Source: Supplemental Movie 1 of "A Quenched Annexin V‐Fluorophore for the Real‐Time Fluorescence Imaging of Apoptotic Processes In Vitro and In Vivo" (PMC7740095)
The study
The authors make Q-annexin V, an annexin V carrying a near-infrared dye (ATTO655) designed to be dark when unbound and to light up on binding phosphatidylserine exposed on the outside of a cell, and test it in cultured cells, 3D cultures and mice.

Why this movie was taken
It tests the probe in live 2D culture without washing. The cells are ZHBTc4 mouse embryonic stem cells, treated with doxycycline for 2 days before imaging to deplete the pluripotency factor Oct4; an untreated control is a separate movie. Single panel: grey is the transmitted-light image; green is taken to be Q-annexin V and red propidium iodide (PI), which stains cells whose membrane is no longer intact (these colours are stated for another figure, not for this movie). Confocal imaging was every 30 min for 3 days; the file has only 35 frames, so the time per frame is unsure. No clock or scale bar is visible in the frames supplied.

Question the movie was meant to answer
Do Oct4-depleted cells become labelled by Q-annexin V or PI over time, which cells, and when relative to changes in their shape?

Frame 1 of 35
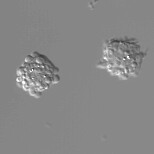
These are two colonies of mouse embryonic stem cells that have lost, or are losing, the factor that keeps them pluripotent. In ZHBTc4 cells the only working Oct4 comes from a transgene that doxycycline shuts off, and other work shows that without it the cells leave self-renewal and turn toward trophoblast-like fates, flattening and spreading; some may die on the way.

A healthy cell uses flippases to hold phosphatidylserine on the inner face of its plasma membrane. In apoptosis, caspases typically inactivate flippases and activate scramblases, so the lipid reaches the outer face, where Q-annexin V can bind and light up. PI reaches nucleic acids only once the membrane leaks, usually later. The movie therefore asks whether exposure, leakage and shape change occur in the same cells, and in what order.

After two days of doxycycline, both colonies are still compact, but they differ. One carries distinct rounded cells around its margin, which could be loosely attached, dividing or early dying cells; shape alone cannot decide. The other has a ragged edge with thin pointed protrusions reaching onto the substrate, probably the start of spreading. Neither shows detectable Q-annexin V or PI signal, so there is no sign yet of exposed phosphatidylserine or membrane rupture.

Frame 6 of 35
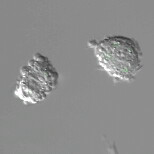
Faint Q-annexin V signal now dots both colonies, but it probably does not yet report widespread death. It first appears as a speck in the colony with protrusions and is now in several small patches there and more weakly in the other colony. No PI signal is visible. A few cells or fragments may be exposing phosphatidylserine ahead of membrane leakage, but the patches are too small and dim to assign to dying cells. In the companion movie of a smooth, growing colony, probably the untreated control, similar dim specks come and go without visible death or PI entry, so uptake, autofluorescence or routine cell turnover explains them at least as well.

Most cells remain cohesive and active. The first labelled colony alternates between a ragged edge and a smooth dome, probably as contractile tension and adhesion pull cells together while edge cells keep extending and retracting protrusions. This weakens my earlier reading of steady spreading. The other colony bends, then becomes compact and elongates. Its rounded margin cells rearrange without obvious labelling, so rounding here does not predict Q-annexin V binding.

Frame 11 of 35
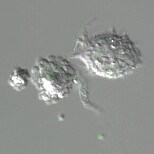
The rounded-cell colony is losing cohesion, and a few of its cells are now probably dying. It pushes out rounded lobes, stretches into a curved arm, then gathers up again beside a small separate cluster that probably broke from the arm. Weaker cell-cell adhesion with continued contractility could explain this. Most lobes and the cluster remain unlabelled, so remodelling and rounding still do not require phosphatidylserine exposure.

Q-annexin V is now stronger inside this colony, with one speck where PI may overlap, a first hint of membrane leakage. A small, round, labelled body lies free on the substrate, probably an apoptotic fragment or shrunken dead cell; its origin is not seen.

Meanwhile flat, elongated cells crawl through, and the other colony draws out a tapered process toward its neighbour. Its Q-annexin V patches shift without clearly growing. The crawling cells carry similar faint signal, so uptake or autofluorescence remains a serious explanation for weak patches.

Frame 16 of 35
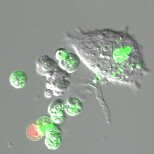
Death has become widespread in the rounded-cell colony: it shrinks sharply late in the interval as smooth spheres strongly labelled by Q-annexin V appear around it. They probably detached from it, though the spheres farther away simply settle into view. The small separate cluster shows the order best: lobed and barely labelled at frames 13 and 14, it collapses into a small, smooth sphere that is already partly labelled at frame 15, then brightens and begins to swell by the next. This refines my earlier reading: lobing can come first without signal, exposure appears with the collapse into a smooth sphere, and swelling follows. The colony's remaining core is largely unlabelled.

PI is now clear for the first time. A small body beside the colony carries faint Q-annexin V at frame 12 and PI one frame later, supporting exposure before leakage. One settled cell brightens from frame 12 and stays PI-negative. A neighbour is already PI-positive with only a thin Q-annexin V rim when first seen, so its sequence is unknown; the labelled cell touching it shows strong PI spots only at frame 15, perhaps because it rotated or because the cells overlap.

The other colony spreads, and labelled specks inside it grow into a large mass, either dying members or corpses engulfed by neighbours. An elongated cell stays nearly unlabelled, arguing against general probe uptake.

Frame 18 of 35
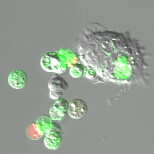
The detached cells now give the clearest evidence so far that phosphatidylserine exposure comes before membrane leakage. One sphere, strongly labelled by Q-annexin V and PI-negative for two frames, becomes PI-positive in the third, within one frame interval. PI sits mainly in discrete spots, probably condensed or fragmented chromatin, while Q-annexin V fades. The earlier PI-positive cell with a thin rim may have reached the same end state. The fading could reflect shed or collapsing membrane, though a focus shift is possible.

Death also overtakes most of the rounded-cell colony's core. It breaks into smooth, labelled bodies, then a bright mass with PI at its edge beside the other colony. One rounded pair stays nearly unlabelled, so smooth rounding alone does not guarantee exposure.

The other colony contracts and remains largely unlabelled, with active spiky edges. Its labelled mass splits, regroups and shifts toward the margin, as corpses moved by living neighbours might, although new deaths could also contribute.

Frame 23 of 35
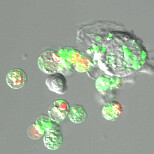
Membranes that had already exposed phosphatidylserine are now failing in more of the dead cells. The isolated sphere has widened by at least a quarter since it was first labelled; it stays PI-negative to about frame 20, then gains PI in spots as its Q-annexin V dims. This is a slower repeat of exposure before leakage, with swelling in between, and fits secondary necrosis. In one lobe of a labelled pair, PI builds up in a single compact ball, probably a condensed nucleus, and PI also spreads through the remains of the rounded-cell colony.

The cell I had followed to PI entry corrects my end-state idea: its PI is almost gone by frame 21 while Q-annexin V returns. Rotation, a focus shift or DNA loss could explain this; membrane repair is unlikely.

The unlabelled pair keeps changing lobes with little signal, so it is probably still alive. Inside the surviving colony, PI overlaps part of the labelled mass from frames 19 to 22, so some bodies there are probably leaky corpses. The colony then spreads a broad, thin lamella while the mass breaks into scattered pieces and the PI is lost from view. Engulfment and breakdown by neighbours could do this, as mouse blastocyst cells engulf dying neighbours [PMC8085119], although new deaths or repacking remain possible. Labelled bodies newly beside it may be expelled corpses or drifted-in cells.

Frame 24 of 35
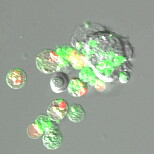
The surviving colony pulls in over this one interval. Its broad lamella shrinks and the processes on its far side withdraw, probably through actomyosin contraction and release of adhesions. As it draws toward the remains of its neighbour, the Q-annexin V-labelled pieces inside regroup into a nearly continuous band. This weakens my earlier inference that their scattering meant breakdown: living cells may simply spread corpses apart and pack them together again, though new deaths could add signal. A partly labelled round body now sits at the trailing margin, either an extruded corpse or a newly dying cell.

The labelled bodies beside the colony shift with it, and one member now shows PI in a rounded lobe. What is probably the same PI-positive sphere ends up beside the unlabelled pair, while the more distant dead cells barely move or change, so the movement is local, probably traction or adhesion. The unlabelled pair becomes a smooth sphere with a round body inside its outline, either stacked cells or one enclosing the other, still with little Q-annexin V and no PI.

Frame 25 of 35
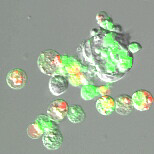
The surviving colony keeps contracting, rounding from a spread sheet into a compact dome with a smooth lower edge, probably as actomyosin tension outpulls its grip on the substrate. Q-annexin V inside it joins into a larger, brighter mass with no clear PI. Packing of corpses could do this, but the increase also fits new phosphatidylserine exposure in members whose membranes still exclude PI. Unlabelled cells still wrap one side, so the colony is not wholly dead. Small unlabelled blebs and a labelled pair, one member PI-positive, now sit at its far margin, either expelled or drifted in.

Two PI-positive spheres appear already labelled, so their deaths were not seen. Probably the same spotted PI-positive sphere has left the unlabelled pair and lies beside them; such free movement favours drift over the traction I suggested. The unlabelled pair now looks like one cell, through fusion, engulfment or overlap, with only faint Q-annexin V and no PI. The distant dead cells barely change.

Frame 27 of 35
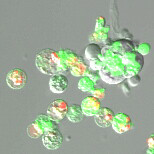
The surviving colony is losing its smooth outline, probably as some members begin to bleb or round up. It first relaxes into a larger dome while its Q-annexin V breaks into smaller patches, then tightens into bulging lobes with a broad labelled mass. That reversal favours repacking of corpses over the steady new exposure I suggested, though new deaths may add to the latest increase. Smooth, clear spheres at its edge look like large blebs, where cortical tension drives fluid under detached membrane, or like rounded cells. Two of them are almost unlabelled, but the sphere at the far margin becomes steadily brighter with Q-annexin V while excluding PI, consistent with continuing phosphatidylserine exposure behind an intact membrane. The colony itself shows no clear PI.

The formerly unlabelled pair, now one granular sphere, gains weak Q-annexin V throughout without PI. It is probably starting to die, long after first rounding, although uptake remains possible.

Three PI-positive spheres shift together toward the other dead cells, and a labelled chain passes by the colony, supporting drift. Among the settled dead cells, the one labelled since frame 12 has swollen and now admits its first weak PI in a cap at one side, a very delayed leakage; the others barely change.

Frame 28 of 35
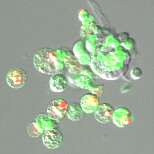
The surviving colony is probably beginning to lose cells or large blebs to death at its edge. The smooth, clear sphere beside the neighbour's remains had almost no Q-annexin V; in its place is a bean-shaped body with diffuse Q-annexin V and no PI. If this is the same body, swelling came before phosphatidylserine exposure, and its membrane still excludes PI. It may instead have merged or overlapped with the labelled body below it. Its lack of granules favours a fluid-filled bleb over a whole cell. Another smooth sphere now sits free of the margin with weak signal.

Much of the colony is still unlabelled: its lower rim is smooth and cohesive, with boundaries that look like packed cells. The internal labelled mass regroups again, with a faint hint of PI overlap that could mark leaky corpses. The colony and nearby labelled chain shift together, and an elongated, unlabelled cell remains beside them. PI fades in the neighbouring remains, perhaps through rearrangement or focus, while the settled dead cells barely change.

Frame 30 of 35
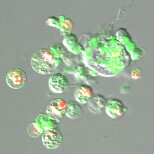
Membrane failure now reaches a body shed beside the surviving colony. Its small, smooth, free sphere carries weak Q-annexin V for two frames, then looks slightly smaller and gains concentrated PI, again placing exposure before leakage. If it is the same body, it contains nucleic acid, so it is probably a shrunken cell or nuclear fragment rather than the fluid-filled bleb I considered. The bean-shaped body rounds, then stretches between colony and labelled chain, still PI-negative.

Inside the colony, Q-annexin V spreads across more of the interior and PI specks become clearer, probably leaky corpses, though new deaths may contribute. Its smooth lower rim stays unlabelled, so living cells probably still enclose them. Labelled lobes at the far margin form a row.

The neighbour's remains thin and disperse as a slender, unlabelled cell appears beside them, perhaps disturbing them. The granular sphere gains slightly more Q-annexin V without PI. Signal fades in the nearby PI-positive spheres, through breakdown, rotation or focus.

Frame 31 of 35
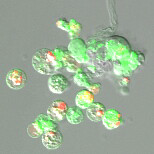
The surviving colony opens up, and its living and dying parts separate. The compact dome with its smooth rim is gone. Most of the Q-annexin V now sits in a bulging mass on the far side, apparently joined by the row of labelled lobes, while largely unlabelled, PI-negative cells lie flatter in the middle. The living cells have probably lost tension or cohesion and respread, pushing out the corpses they enclosed, although new deaths could add to the mass. PI remains limited to small specks there. A long, slender, unlabelled process runs away from the colony, so some cells nearby still elongate.

The bean-shaped body becomes plumper and brighter with diffuse Q-annexin V but no PI, consistent with continuing exposure behind an intact membrane. The neighbour's thinned remains gather into labelled lobes, one PI-positive.

Q-annexin V and PI return in the nearby settled spheres, so their earlier fading was more likely rotation or focus than breakdown. The granular sphere still excludes PI.

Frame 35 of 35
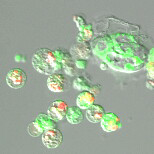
The granular sphere's membrane finally fails: it carried weak Q-annexin V without PI for several frames, then gains PI specks that build up steadily, while a clear bulge forms on one side. Its slow sequence, long after first rounding, again places phosphatidylserine exposure before leakage.

The plump former bean-shaped body probably fails too. Diffuse Q-annexin V leaves its rounded part within one frame, then faint, grainy PI appears, while a compact labelled piece separates below. My reading of continuing exposure was too simple: rupture may have released labelled contents, or two bodies overlapped.

The surviving colony tightens again into a smooth oval, with thin, unlabelled lamellae on its far side, so some cells are probably still alive and motile. Q-annexin V spreads as a network around unlabelled regions with little PI, either corpses wedged between cells or new exposure. Expulsion was therefore incomplete at best, although a PI-positive cluster now lies beside the colony. The settled dead cells barely change.

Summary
Doxycycline shuts off Oct4, so these stem cells lose self-renewal. Other work shows that dying cells move phosphatidylserine to the outer membrane face, where Q-annexin V lights up, and that PI enters once the membrane leaks. Times are frame numbers; the interval is uncertain (30 min as stated, about 2 h if 35 frames span 3 days).

At frame 1 both colonies were compact and unlabelled. Small Q-annexin V patches appeared inside by frame 6, but similar specks occur in the probable untreated control, so they are weak evidence of death. Between frames 11 and 16 one colony shrank as smooth labelled spheres accumulated around it, and by frame 18 most of its core had broken up. PI was clear from frame 13 and entered individual bodies at different times through frame 35.

The second colony persisted, repeatedly spreading and contracting around a shifting labelled mass that showed PI at times. At frame 35 it had thin unlabelled lamellae, so some cells were probably still alive, although Q-annexin V formed a network through much of it.

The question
Partly answered. Many cells became Q-annexin V-positive and a subset later gained PI. Wherever the order could be followed, label came first, but the delay varied: one frame in a small body (12 to 13), about three in one detached sphere (15 to 18), six in the isolated sphere (15 to about 21), about seven in the granular sphere (25 to 32), and 14 or so in the lowest settled sphere (12 to about 26). Some cells were already PI-positive when first seen, so their order is unknown.

Lobing and rounding could occur without label (frames 1 to 11, and the pair through 24). In the isolated sphere, lobing came first, label appeared with collapse into a small smooth sphere (frame 15), and swelling followed. Labelling inside the surviving colony cannot be assigned to single cells.

Supplemental Movie 2, probably the untreated control, shows a smooth colony growing about elevenfold in area by frame 30 with only dim specks and no clear PI. That fits death following doxycycline treatment, but one field cannot separate Oct4 loss from an effect of the drug itself.

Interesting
First, PI can be lost from dead cells. It fades from the cell that was strongly positive at frame 16 and is nearly gone by 35, while other spheres keep theirs, so simple bleaching is unlikely. The detached sphere that gained PI at frame 18 had almost none by 21 and stayed Q-annexin V-positive and PI-negative through 35. A late PI count would miss such corpses. Moderately sure; DNA loss, rotation and focus are not separated. Test with a histone reporter and z-stacks.

Second, swelling comes between exposure and leakage. The isolated and lowest settled spheres each widened by about a quarter or more after labelling and before clear PI, as if the membrane were losing control of ions and water before admitting PI. Caspase-3-cleaved gasdermin E can drive such secondary necrosis in other cells [PMC5216131]. Moderately sure about the order, unsure about the cause. Test with a caspase reporter, volume imaging, osmotic protection and gasdermin E loss.

Third, the unlabelled pair looks like a cell within a cell at frame 24, then becomes one granular sphere that slowly dies. This could be engulfment or entosis, and the colony's labelled mass could likewise be engulfed corpses, since mouse blastocyst cells engulf dying neighbours [PMC8085119]. Low confidence; overlap is possible. Test with two-colour membrane-labelled cells, z-stacks, an acid-sensitive dye and ROCK inhibition.

